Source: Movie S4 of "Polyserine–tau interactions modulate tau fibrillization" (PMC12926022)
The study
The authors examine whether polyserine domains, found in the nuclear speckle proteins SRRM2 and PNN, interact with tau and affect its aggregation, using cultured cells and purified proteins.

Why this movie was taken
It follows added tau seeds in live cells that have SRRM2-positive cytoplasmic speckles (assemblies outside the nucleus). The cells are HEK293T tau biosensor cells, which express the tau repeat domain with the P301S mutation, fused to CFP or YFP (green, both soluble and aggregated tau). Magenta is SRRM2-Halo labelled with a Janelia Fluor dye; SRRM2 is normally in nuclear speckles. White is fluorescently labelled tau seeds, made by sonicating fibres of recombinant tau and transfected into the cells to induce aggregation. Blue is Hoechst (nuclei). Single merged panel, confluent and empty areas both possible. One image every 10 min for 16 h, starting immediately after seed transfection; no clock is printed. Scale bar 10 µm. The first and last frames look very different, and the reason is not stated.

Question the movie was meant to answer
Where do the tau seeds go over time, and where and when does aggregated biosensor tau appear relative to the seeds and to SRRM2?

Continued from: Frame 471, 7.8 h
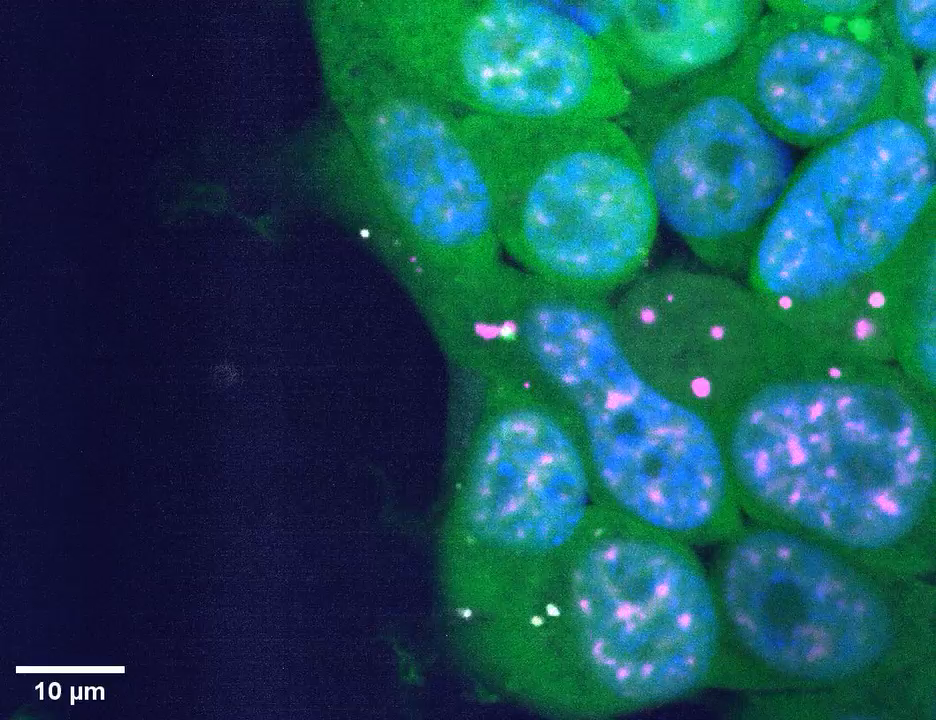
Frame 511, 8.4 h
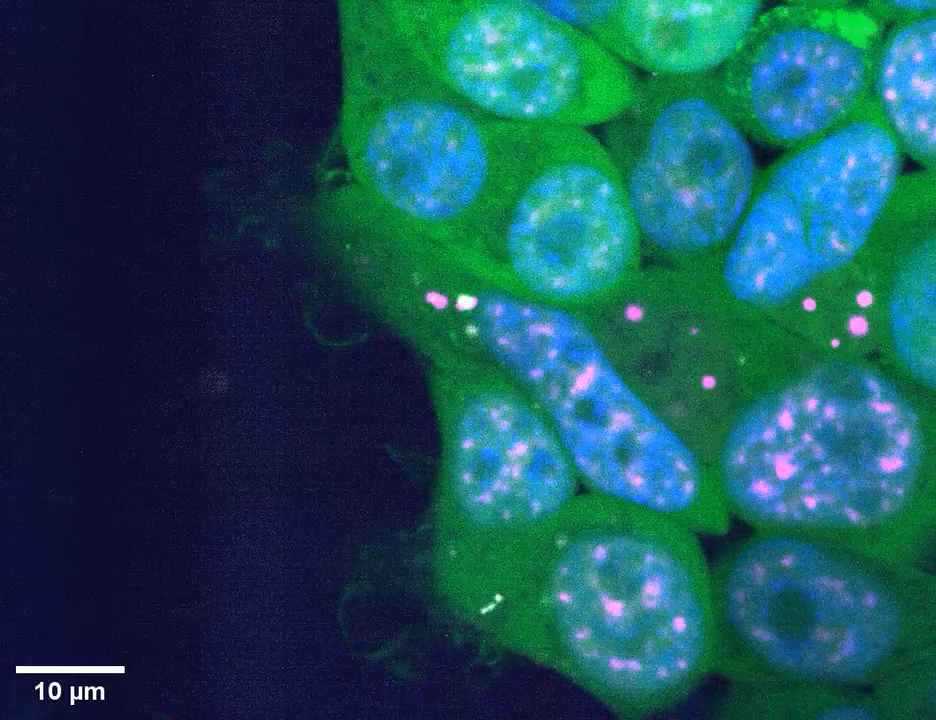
Tau aggregation is now spreading through the upper cell. Its lobed inclusion has become a broader mass by 8.3–8.4 h, and many small biosensor-bright puncta now dot the cytoplasm around the nucleus. Existing aggregates probably fragment or shed fibrils that template soluble tau elsewhere. The cytoplasm between puncta looks dimmer, perhaps the first depletion of the pool, though focus also changed. Most puncta carry no obvious SRRM2, so propagation here need not stay at an assembly.

The two tracked SRRM2 assemblies parted by 8.0 h and now lie about 3 µm apart, so their earlier joining was reversible adhesion, not incomplete fusion. The white material stayed with one partner and now covers much of it, consistent with stable seed–biosensor–SRRM2 association; the other remains two-lobed and aggregate-free.

Next door, tiny pale puncta appear from 8.1 h without docking on the round SRRM2 bodies. In the lower cell, seeds form a short chain, still without an evident inclusion.

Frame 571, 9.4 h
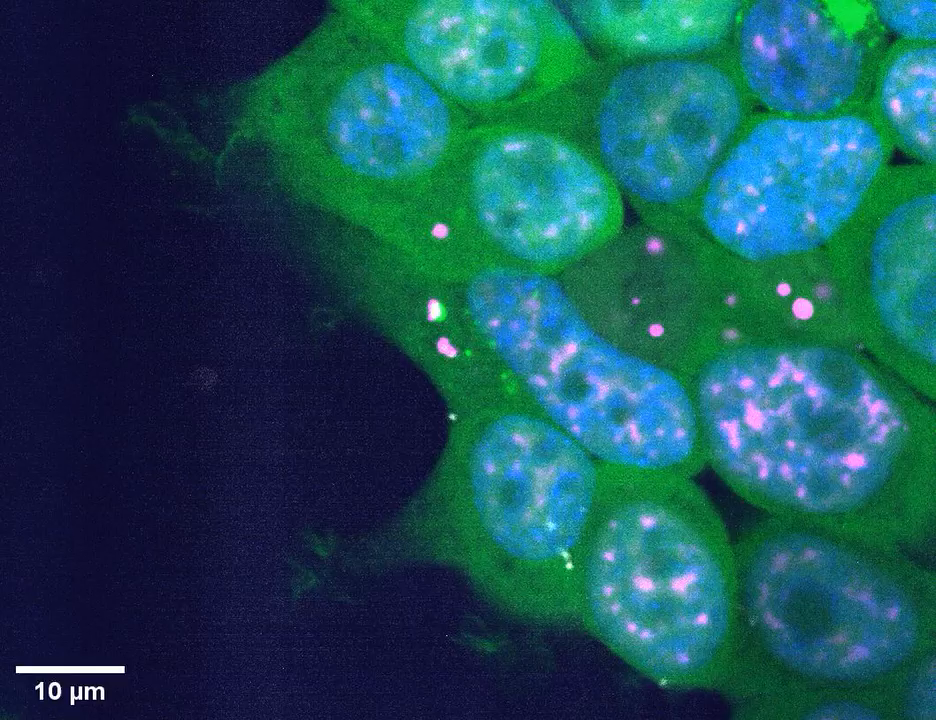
Biosensor aggregation now appears to extend beyond the SRRM2 assembly in the tracked cell. The seeded SRRM2 body still carries its white focus and, at 9.4 h, a clear biosensor-bright cap on its nuclear side. Small biosensor puncta, first hinted at around 8.7–9.1 h, now lie several micrometres away along the elongated nucleus without evident SRRM2. Shed fibrils probably seeded them, although independent seeds too faint to see could also have done so. The lobed body touched its partner again at 9.1 h and separated. It then showed only a tiny white focus at one end, at 9.2–9.4 h, so brief contact may hand over a little seed or converted tau but has not yet started visible growth there.

In the lower cell, the seed chain moved from the periphery to beside a nucleus by 9.2 h. This suits inward endosomal transport, and enclosure would explain the continued lack of inclusions.

A round, seed-free SRRM2 body has been visible above the seeded one since 8.7 h; its origin is unclear. Next door, two round bodies repeatedly touched without lasting fusion and remain aggregate-free. The upper cell's inclusion remains large and intense, partly out of view.

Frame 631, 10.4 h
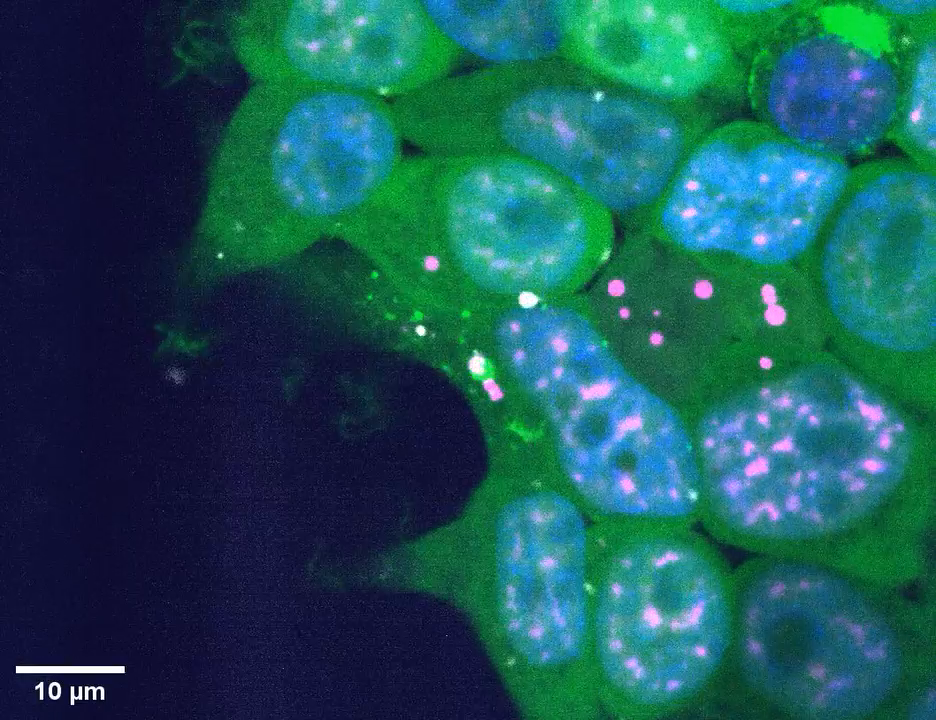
Tau conversion is now spreading through the tracked cell's cytoplasm. The sparse puncta along the elongated nucleus become short streaks by 9.9–10.1 h and an irregular, branched aggregate by 10.4 h, probably through fibril elongation and clustering. At 10.1 h a short beaded strand of biosensor extends from the cap of the seeded SRRM2 body toward the nucleus, the kind of growth that could break off and seed new sites, though no fragment was seen to detach. More puncta now extend into the thin cell margin, most without evident SRRM2, so growth is not confined to assemblies. The lobed partner is touching the seeded body again by 10.4 h, yet stays largely aggregate-free.

A second large white body appears at the tip of the elongated nucleus at 9.9 h and persists. It could be a seed cluster or converted tau on SRRM2, and its abrupt appearance suggests arrival from another plane.

In the upper cell, the cytoplasm and nucleus look dim around the large inclusion. The nuclear signal has fallen steadily since about 6.5 h while an aggregate-free neighbour's held, which supports depletion of soluble tau. In the lower cell, the seed chain scattered by 9.6 h without producing an inclusion, so its earlier inward movement was not lasting. Next door, SRRM2 bodies remain aggregate-free, even when touching.

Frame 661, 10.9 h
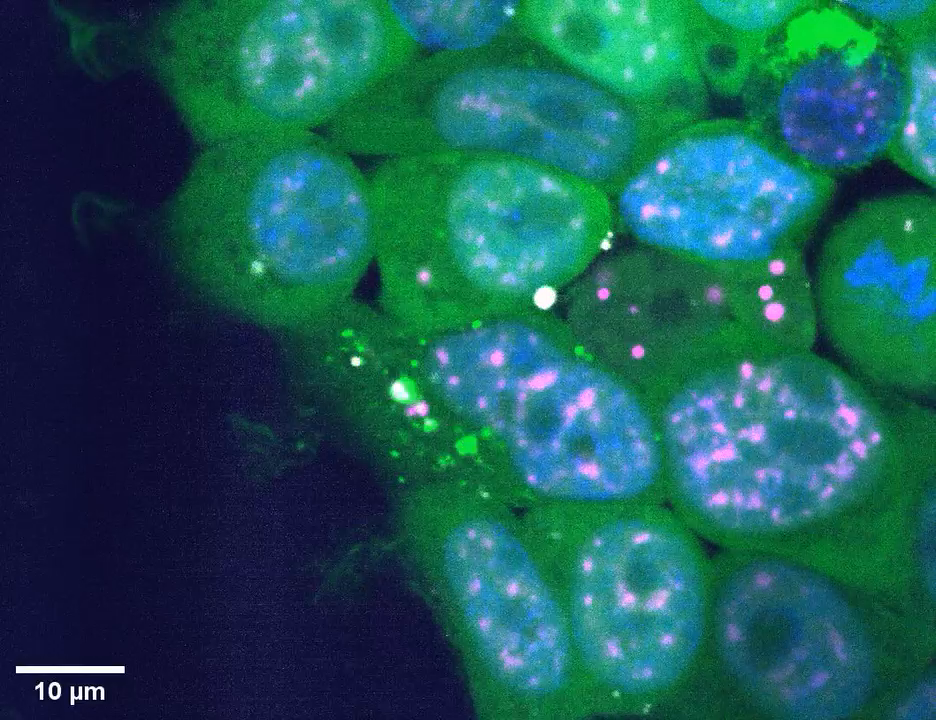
Tau aggregates are multiplying through the tracked cell, with the seeded SRRM2 assembly as one growth site among many. Converted biosensor now surrounds more of that assembly's white core, consistent with fibril growth on its surface, while the attached lobed SRRM2 still shows little conversion. The branched aggregate was lost from view at 10.6 h; small puncta lay there at 10.7 h, then a compact inclusion about 2 µm wide by 10.9 h. Clustering and growth fit this sequence, though focus contributes. Puncta also appear along the nucleus's far side from 10.7 h, so aggregates now reach more of the cytoplasm, mostly without SRRM2.

The large white body now lies at a junction between cells without a biosensor cap, so it is more likely a seed cluster caught between cells than converted tau in the tracked cell.

A right-hand cell entered mitosis: its chromosomes condensed by 10.6 h and gathered centrally by 10.9 h. Nuclear speckles are no longer evident there, as expected from their mitotic disassembly, and its biosensor stays diffuse. The neighbour's SRRM2 bodies remain aggregate-free.

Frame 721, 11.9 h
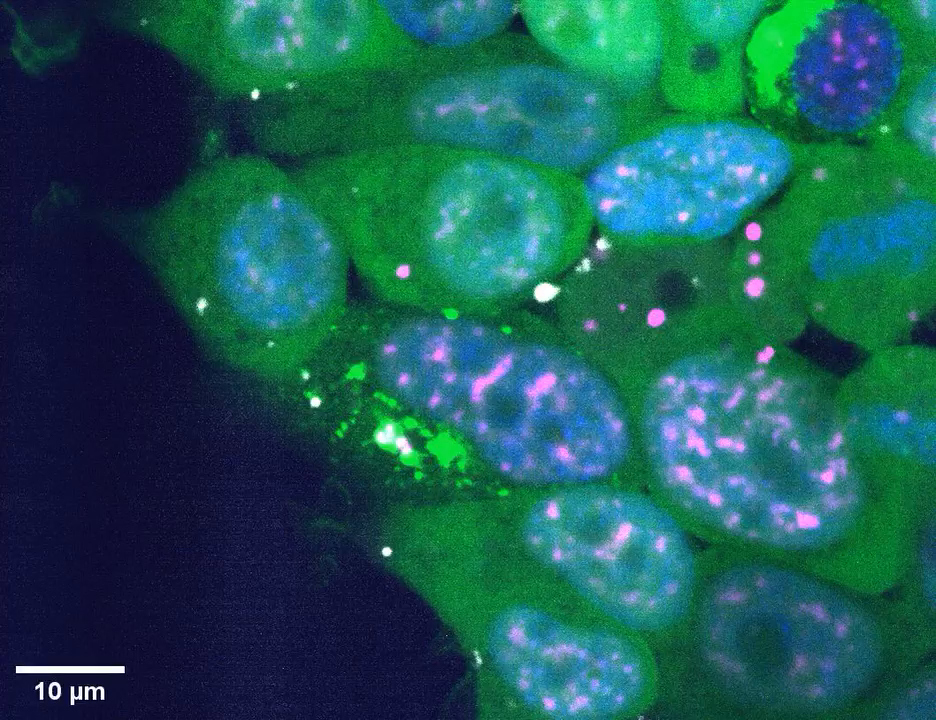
Tau conversion now appears to involve both partners of the tracked SRRM2 pair. The lobed body was still distinct from the white core at 11.4 h, but from 11.5 h white foci extend across it and persist. Newly converted biosensor overlapping SRRM2 probably explains this, although redistributed seed would look the same; the lobe no longer resists conversion as clearly. The neighbouring inclusion enlarges into an irregular mass almost touching the pair by 11.9 h, and the cytoplasm between the many puncta looks dim, consistent with growing aggregates consuming soluble tau.

The mitotic cell held a central chromosome plate through 11.5 h and had two separated chromosome sets in distinct daughters by 11.7 h. By 11.9 h small SRRM2 bodies dot their cytoplasm while biosensor stays diffuse, supporting a mitotic source of seed-free cytoplasmic speckles.

Next door, a boundary and different biosensor levels suggest that the round SRRM2 bodies occupy two cells, not one. One body abuts seed at a cell edge at 11.5–11.7 h without a biosensor inclusion; a membrane may separate them.

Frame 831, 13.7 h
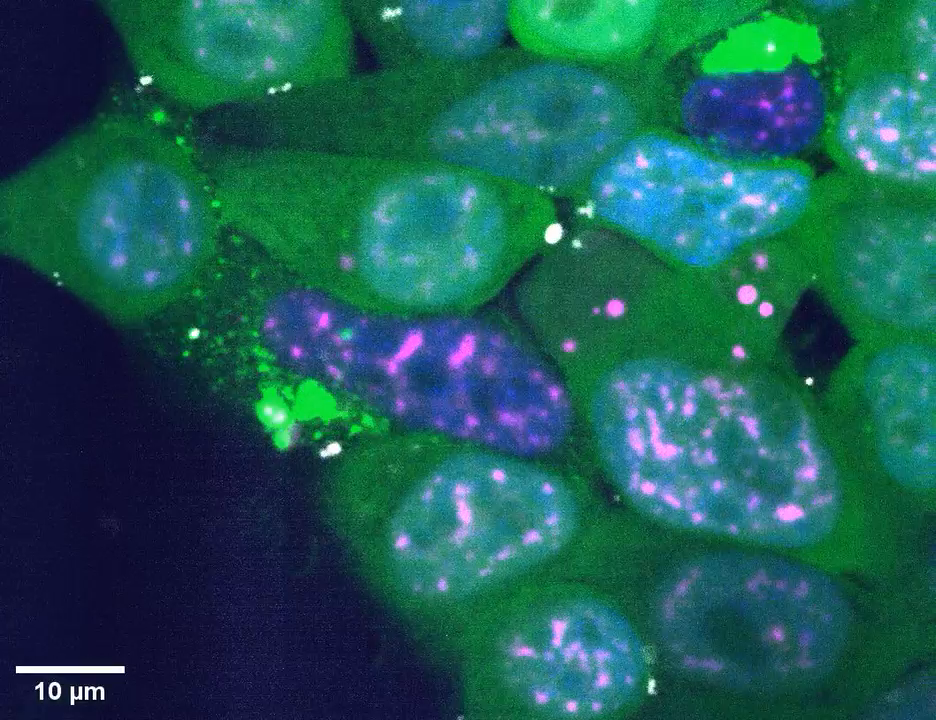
Aggregated tau has become the dominant biosensor form in the tracked cell. The irregular inclusion beside the SRRM2 pair joined the converted tau around it by 12.5–12.8 h, leaving one large lobed deposit. The white core faded from 13.1 h and is now a pale centre inside biosensor aggregate; burial, SRRM2 loss or focus could explain this. The nucleus also lost most of its biosensor haze, probably because soluble tau exchanges across the envelope and the cytoplasmic aggregates act as a sink. A small biosensor focus moves with the nucleus from 12.8 h, perhaps intranuclear or in an envelope fold, without clear SRRM2 overlap.

Puncta now reach far between neighbouring cells, probably inside a thin extension of this cell; the neighbours stay diffuse, so transfer is not shown. The upper cell's inclusion forms a compact cap against its nucleus.

The mitotic daughters have rebuilt interphase nuclei, and most of their small cytoplasmic SRRM2 bodies are no longer evident, consistent with reimport. One large body near the upper daughter's nucleus was still visible at 13.2–13.4 h, so clearance is not complete. The neighbours' SRRM2 bodies remain aggregate-free.

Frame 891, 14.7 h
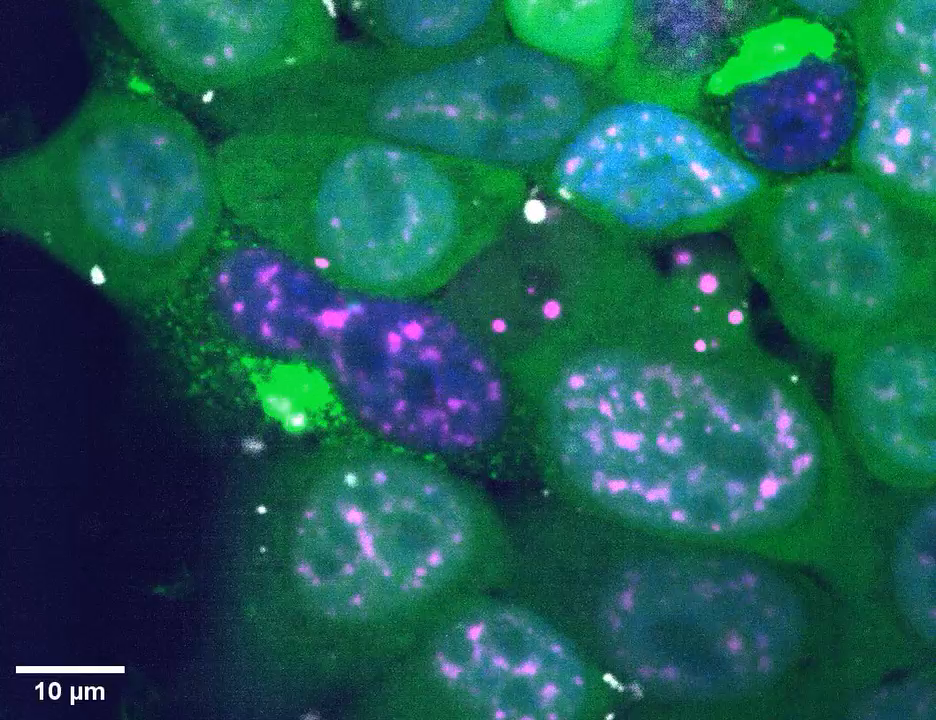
The tracked cell is now consolidating its aggregated tau. The separate lobes of its deposit came together by about 14.2 h and have stayed as one mass about 6 µm across, while fine puncta persist around it. Its area in this plane has stayed near 28 µm² since then, so clustering of existing aggregates, perhaps by motor-driven transport toward the nucleus, explains this better than continued growth. White foci are again distinct at the deposit's outer edge, so the core's earlier fading probably reflected focus or orientation, not permanent burial or loss. Whether they still contain SRRM2 as well as seed cannot be told here.

The nucleus has developed a waist beside the mass, perhaps from local pressure, but cell crowding could also bend it. Its SRRM2 speckles persist, so the cytoplasmic deposit has not visibly emptied them.

The upper cell keeps its cap-like inclusion against a biosensor-poor nucleus. A compact white core lies inside the cap at 13.9–14.4 h, consistent with growth around seed or SRRM2. Near one mitotic daughter's nucleus, a small SRRM2 body carrying a white focus appears at 13.9–14.1 h without any inclusion. Next door, the round SRRM2 bodies rearrange yet remain aggregate-free, and the large seed cluster stays near the cell boundary without recruiting obvious biosensor.

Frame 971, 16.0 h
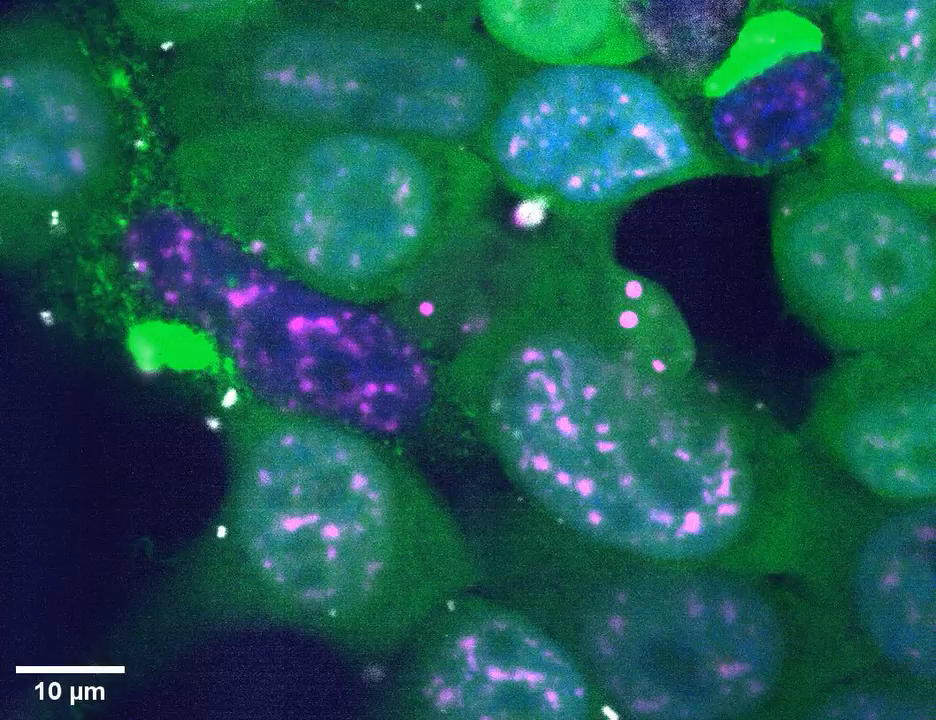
The tracked cell ends the movie with most visible biosensor in one compact inclusion. The deposit smooths and elongates from about 15.1 h into an oval roughly 8 by 4–5 µm at 16.0 h. Its area in this plane is still about 28 µm², as at 14.7 h, so it is being reshaped rather than growing, as expected once little soluble tau is left to add. White material persists at its outer end, but separate SRRM2 cannot be resolved. Puncta still extend between the neighbours, whose biosensor stays diffuse. The nucleus stays biosensor-poor and keeps its SRRM2 speckles.

Next door, a round SRRM2 body lies about 3 µm from the large seed cluster at 15.2–15.6 h, then touches it by 15.8 h and partly overlaps it at 16.0 h. No biosensor cap forms; a membrane may separate them, or conversion may need longer. The other round bodies remain aggregate-free, even as a gap opens from 14.8 h and widens, probably because these cells are pulling away from the right-hand neighbours. Over 16 h, SRRM2 without accessible seed has not visibly converted tau.

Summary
Soluble tau biosensor acts as a substrate that amyloid seeds reaching the cytosol can template into aggregates. For nearly 6 h it stayed diffuse as spreading cells and stage drift filled the view. Seed associated with a cytoplasmic SRRM2 assembly in one cell from 0.4 h. A second seed docked on it at 3.7 h, came off at 4.1 h and apparently met another assembly by 5.3 h, so contact was reversible, although a smaller focus was still on the first body at 4.1 h. An upper cell brought a ready-made inclusion into the field at 5.9 h. In the tracked cell, biosensor foci touched the first-seeded assembly at 5.9 and 6.4 h, and a cap was resolved at 6.9 h and persisted from 7.4 h. Puncta then appeared away from SRRM2 from about 9 h and multiplied through 10–12 h, probably from shed fibrils. By 13.7 h aggregates dominated and the nucleus had lost its biosensor haze, consistent with depletion of a shared soluble pool. The lobes merged by 14.2 h, and the deposit then changed shape without growing in this plane. Neighbouring SRRM2 bodies without evident accessible seed never visibly converted tau.

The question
The movie answers partly. Seeds stayed at cell margins, sat between cells, or moved inward; some contacted cytoplasmic SRRM2, often temporarily (0.4–5.6 h). In the tracked cell, the first aggregate grew on the SRRM2 body that had carried seed longest (5.9 h, resolved at 6.9 h), hours after first contact, whereas its partner, which lost its large seed by 5.9 h, showed no visible growth then. Later aggregates grew largely without evident SRRM2 (9.4–10.9 h) and merged into a large deposit (13.7–16.0 h). The upper cell's inclusion lay beside an SRRM2 body and held a white core (7.3–7.4 h, 13.9–14.4 h), but its origin was unseen. This sequence fits earlier biosensor work in which about two thirds of SRRM2-containing aggregates began at cytoplasmic speckles or mitotic SRRM2 bodies [PMC9934293]. Overlap of seed, biosensor and SRRM2 in the merge, single-plane focus and only one well-followed cell prevent proof that SRRM2 promotes conversion.

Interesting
1. Both aggregate-bearing nuclei lost biosensor (upper cell from about 6.5 h, tracked cell from about 10.5 h) while an aggregate-free neighbour's nucleus did not, yet both kept SRRM2 speckles. Cytoplasmic aggregates may drain nuclear tau without the sudden SRRM2 outflow, "nuclear collapse", described in a third of such aggregates elsewhere [PMC9934293]. Depletion is well supported, its route less so. Photobleach or photoconvert nuclear biosensor and measure exchange, alongside nuclear SRRM2 intensity.

2. Cytoplasmic SRRM2 bodies came in two kinds. In one probable post-mitotic cell many bodies (2.3–3.0 h) vanished by about 4.5 h as its nucleus filled with speckles, and daughters of a division seen at 11.7 h lost most of theirs by 13.7 h. Neighbours' round bodies lasted throughout. Mitotic bodies may be reimported, whereas persistent ones may have altered composition or dynamics. Fairly sure for the first cell; occasional bodies remained in a daughter. Track divisions in 3D and compare recovery after photobleaching.

3. Seed-associated SRRM2 bodies were often lobed, and two touched at 7.4–7.8 h then parted by 8.0 h. Round, seed-free bodies also touched without fusing, so limited fusion may be intrinsic, with fibrils adding deformation. Low confidence about the fibril effect. Mix purified polyserine assemblies with fibrils or monomer and measure shape, fusion and recovery.

